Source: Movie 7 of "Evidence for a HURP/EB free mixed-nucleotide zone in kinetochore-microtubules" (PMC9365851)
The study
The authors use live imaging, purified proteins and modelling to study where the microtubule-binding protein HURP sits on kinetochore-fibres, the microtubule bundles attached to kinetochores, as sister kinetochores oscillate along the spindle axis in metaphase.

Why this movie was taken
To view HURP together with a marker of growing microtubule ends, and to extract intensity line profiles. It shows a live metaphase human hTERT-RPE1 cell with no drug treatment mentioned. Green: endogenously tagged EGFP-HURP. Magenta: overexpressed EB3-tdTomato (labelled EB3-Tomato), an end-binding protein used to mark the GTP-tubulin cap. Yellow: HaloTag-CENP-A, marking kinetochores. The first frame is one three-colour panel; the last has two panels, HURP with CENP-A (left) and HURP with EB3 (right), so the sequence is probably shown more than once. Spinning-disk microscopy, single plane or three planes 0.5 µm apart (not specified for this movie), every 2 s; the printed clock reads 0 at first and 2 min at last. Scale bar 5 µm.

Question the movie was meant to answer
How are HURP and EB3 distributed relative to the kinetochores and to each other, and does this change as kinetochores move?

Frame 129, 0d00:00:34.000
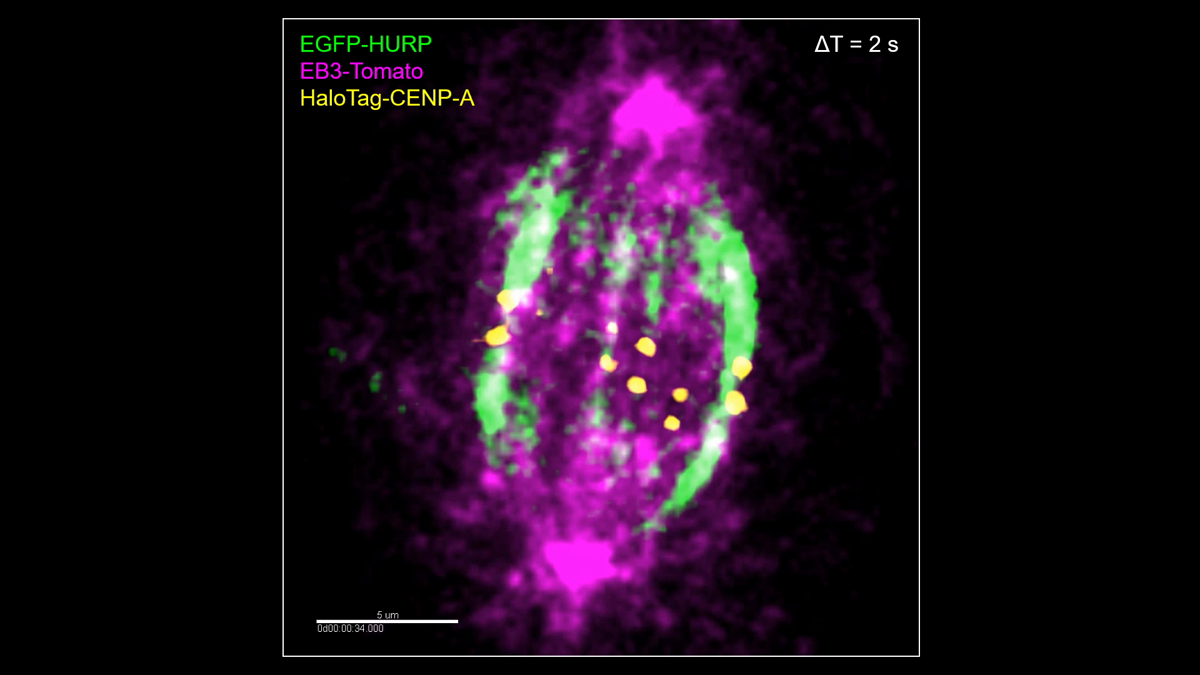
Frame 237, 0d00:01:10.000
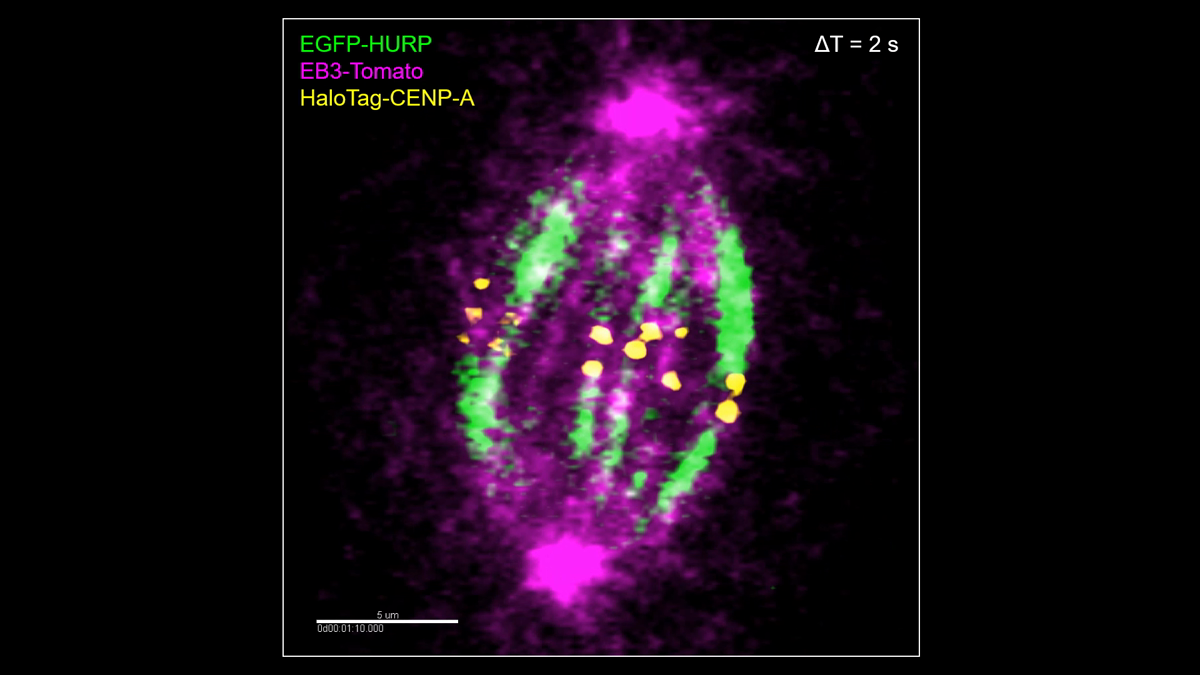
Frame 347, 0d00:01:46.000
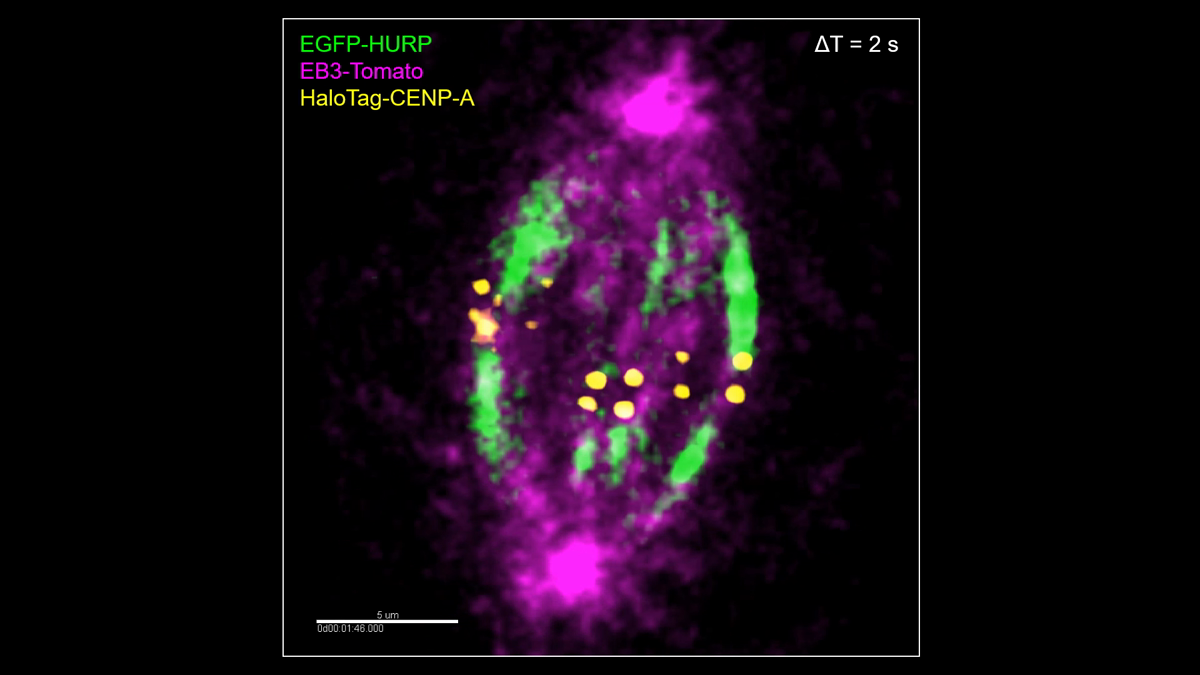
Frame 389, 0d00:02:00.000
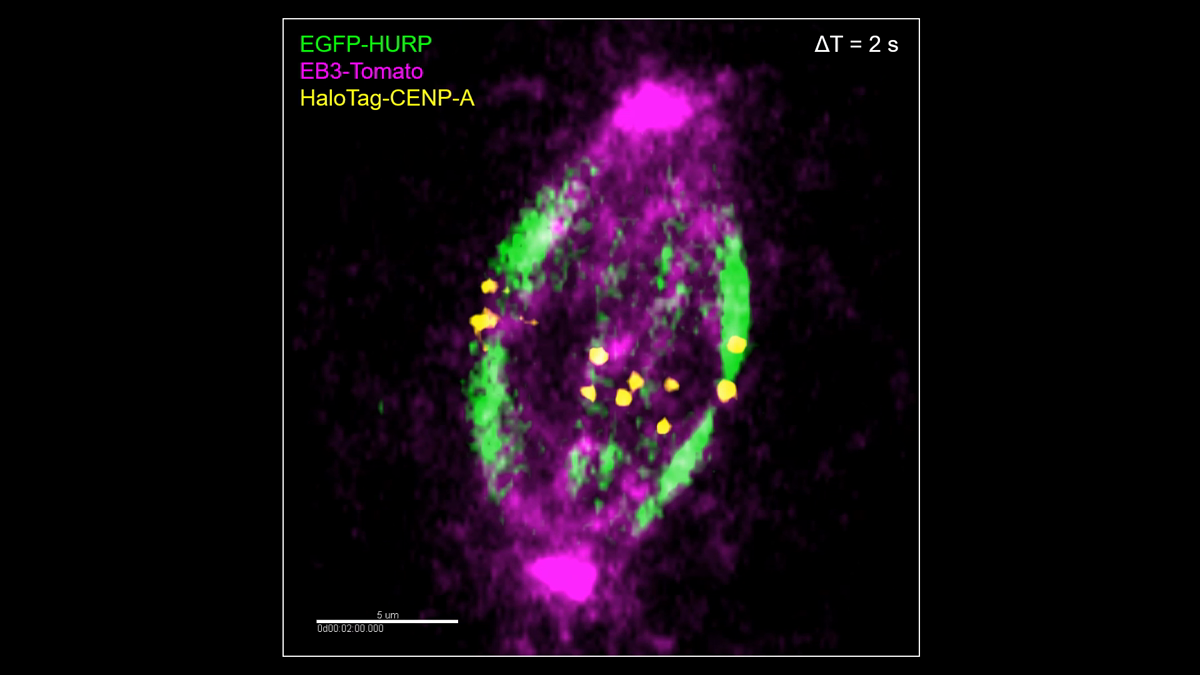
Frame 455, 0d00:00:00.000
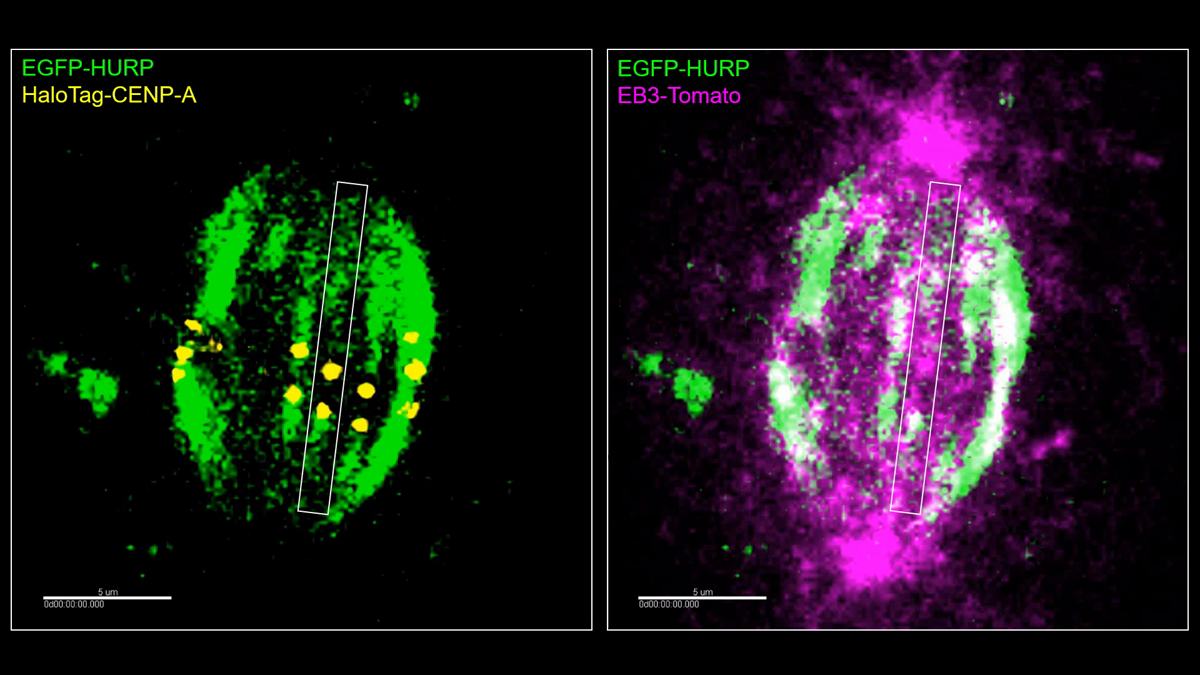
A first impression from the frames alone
One central pair leads toward the upper pole, and later the lower pole, with little HURP against its leader. Frames: while this pair climbs (about 0:30-1:15), no distinct HURP stripe abuts its small upper kinetochore. The nearby stripe is aligned with the neighbouring second pair. Near 2:00, when the pair descends, the closest HURP belongs to the curved outer fibre about 1 µm away. Early on, HURP did sit just below its lower leader. This weakens the summary's claim that HURP sits close to leaders in the central pairs generally. Inference: either its k-fibre lies out of plane, or shortening fibres can be HURP-poor if the lattice being removed is young.

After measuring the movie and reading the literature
Kinetochore pair leaving focus appears to lack HURP
One of three central kinetochore pairs tracked in this dividing cell moves toward each pole in turn with little HURP visible ahead of it, probably because its fibre leaves the thin focal slice, although the depth images that would settle this are not available.

What cannot be settled comes first: no z-planes or tubulin channel exist in these files, so the cause is inferred, and one proxy test went against my preferred reading.

During metaphase, sister kinetochores swing along the spindle; the leader rides a shrinking fibre and the trailer a growing one. The source paper says HURP abuts leaders and is missing behind trailers. The first reader noticed that the rightmost central pair in Movie 7 seems to break this rule.

The pattern is seen in 1 of 3 central pairs, with one correction. I tracked the pairs in the panel showing HURP without EB3 and measured HURP just poleward of each kinetochore, allowing for tilt. Pair 3's leader had 11 on the climb, against 59 and 182 for its neighbours, and 14 on the last descent, against 145 and 101. Its lower fibre had HURP at 121 early on. The climb is dark only until about 56 s; a hazy stripe lies ahead of the leader from 58 to 72 s.

The reader's first inference, a fibre out of plane, I rate at about 60%. Pair 3's upper CENP-A spot shrinks from about 220 to 17 pixels, and the imaging covered one or three planes. In Movie 6, 1 of 3 tracked pairs behaves the same: its leader's CENP-A fades from 256 to 36 pixels while HURP is 14 and then 5, against 134 and 144 for the others. So the 2 HURP-poor pairs among 6 are the 2 that fade for long. Against this, spot size within Movie 7 does not track leader HURP (rho 0.11 in pair 3, -0.26 in pairs 1 and 2). Pair 1's upper spot shrinks briefly without losing HURP, pair 3's lower spot is only moderately small on its dark descent, and EB3 is not lower at pair 3 at every time.

The second inference, a young lattice, is not sufficient by itself: pairs 1 and 2 carry bright HURP on lattice of similar estimated age. That comparison assumes pair 3's fibre was in view.

A truly HURP-poor fibre (about 20%) remains open. In fixed cells the paper scores about 11% of pairs with no HURP on one side and 6.8% with gaps on both sides. Its light-sheet tracking of 69 pairs reports HURP on leaders. Figure 4E plots only the boxed neighbour, pair 2.

This one pair therefore does not overturn the general claim. In these two cells, HURP-poor leaders came from pairs with fading CENP-A, so thin-section counts need a focus check.

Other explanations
1. Truly HURP-poor fibre (thin K-fibre or fibre-to-fibre variation): about 20%, untested.
For: the paper scores 'No HURP on one side' in fixed cells with tubulin present; the against-evidence listed for the focus account.
Against: the same lower fibre had HURP at 121 at 6-20 s; light-sheet tracking of 69 pairs, where focus matters less, reports HURP on leaders, although those are averages plus one example pair.
2. Young lattice as main cause: about 10%.
For: the paper's model ties HURP to nucleotide state, and Fig. 4E shows low HURP on both sides of the boxed pair at a turn. Pair 2 is also low just after reversal (23 at 72 s, age 14-16 s; 42 at 78 s, age 28-36 s).
Against: at 104-118 s pair 3's tip lattice was made 42-78 s earlier (no flux) or 28-60 s earlier (assumed flux 1 µm/min) and HURP is 4-27; pair 1 at 68-74 s (no-flux ages 32-68 s) has 112-136 and pair 2 at 82-90 s (no-flux ages 46-78 s) has 82-166. So age alone is not sufficient. This test assumes pair 3's fibre was in view; if it was out of focus its darkness says nothing about age. The climb could not be tested, as that lattice largely predates the movie.
3. Bleaching and black-level clipping alone: about 5%. Green halves, but neighbours are bright at the same times.
4. Mis-aimed corridor or strongly curved fibre: about 5%. The ±25° straight search found nothing.

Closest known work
Nearest: PMC9365851 (source paper, opened). Same: HURP on leaders, with minorities lacking HURP on one side or having gaps on both. Different: those minorities are fixed-cell snapshots, not followed through a poleward run. What is left as new is one pair (plus one in Movie 6) followed live with a HURP-poor leader, for which focus is the likelier cause.
PMC10361663 (opened, passages): HURP FRAP and photoactivation with flux changes; cites Dudka 2019 for HURP accumulating inversely with K-fibre length; no leader/trailer analysis in the passages returned.
PMC4457160 (opened, passages): EB3 at single metaphase kinetochores; sister K-fibres are normally in mixed polymerisation states; no HURP in the passages returned.
PMC11549086 (opened, passages): HURP and Kif18A; no sister-pair HURP pattern in the passages returned.
PMC4764575 and PMC12935310: seen in search only.

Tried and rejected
- Corridor aimed wrongly: searched ±25°, still near zero.
- Young lattice as sufficient cause: age-matched comparison with assumed flux 0, 0.5 and 1 µm/min; conditional on the fibre being in view.
- CENP-A size as a quantitative predictor within Movie 7: failed (0.32 pooled, 0.11 pair 3, -0.26 pairs 1+2). It separates pairs, not moments.
- Movie 6: pair C lost one kinetochore after 26 s and is used only to then (10 leader time points); pair D's upper kinetochore lost after 78 s.
- Movies 1 and 2: too crowded in projection to assign fibres by eye; not scored.
- Not possible: z-planes and tubulin for this cell.

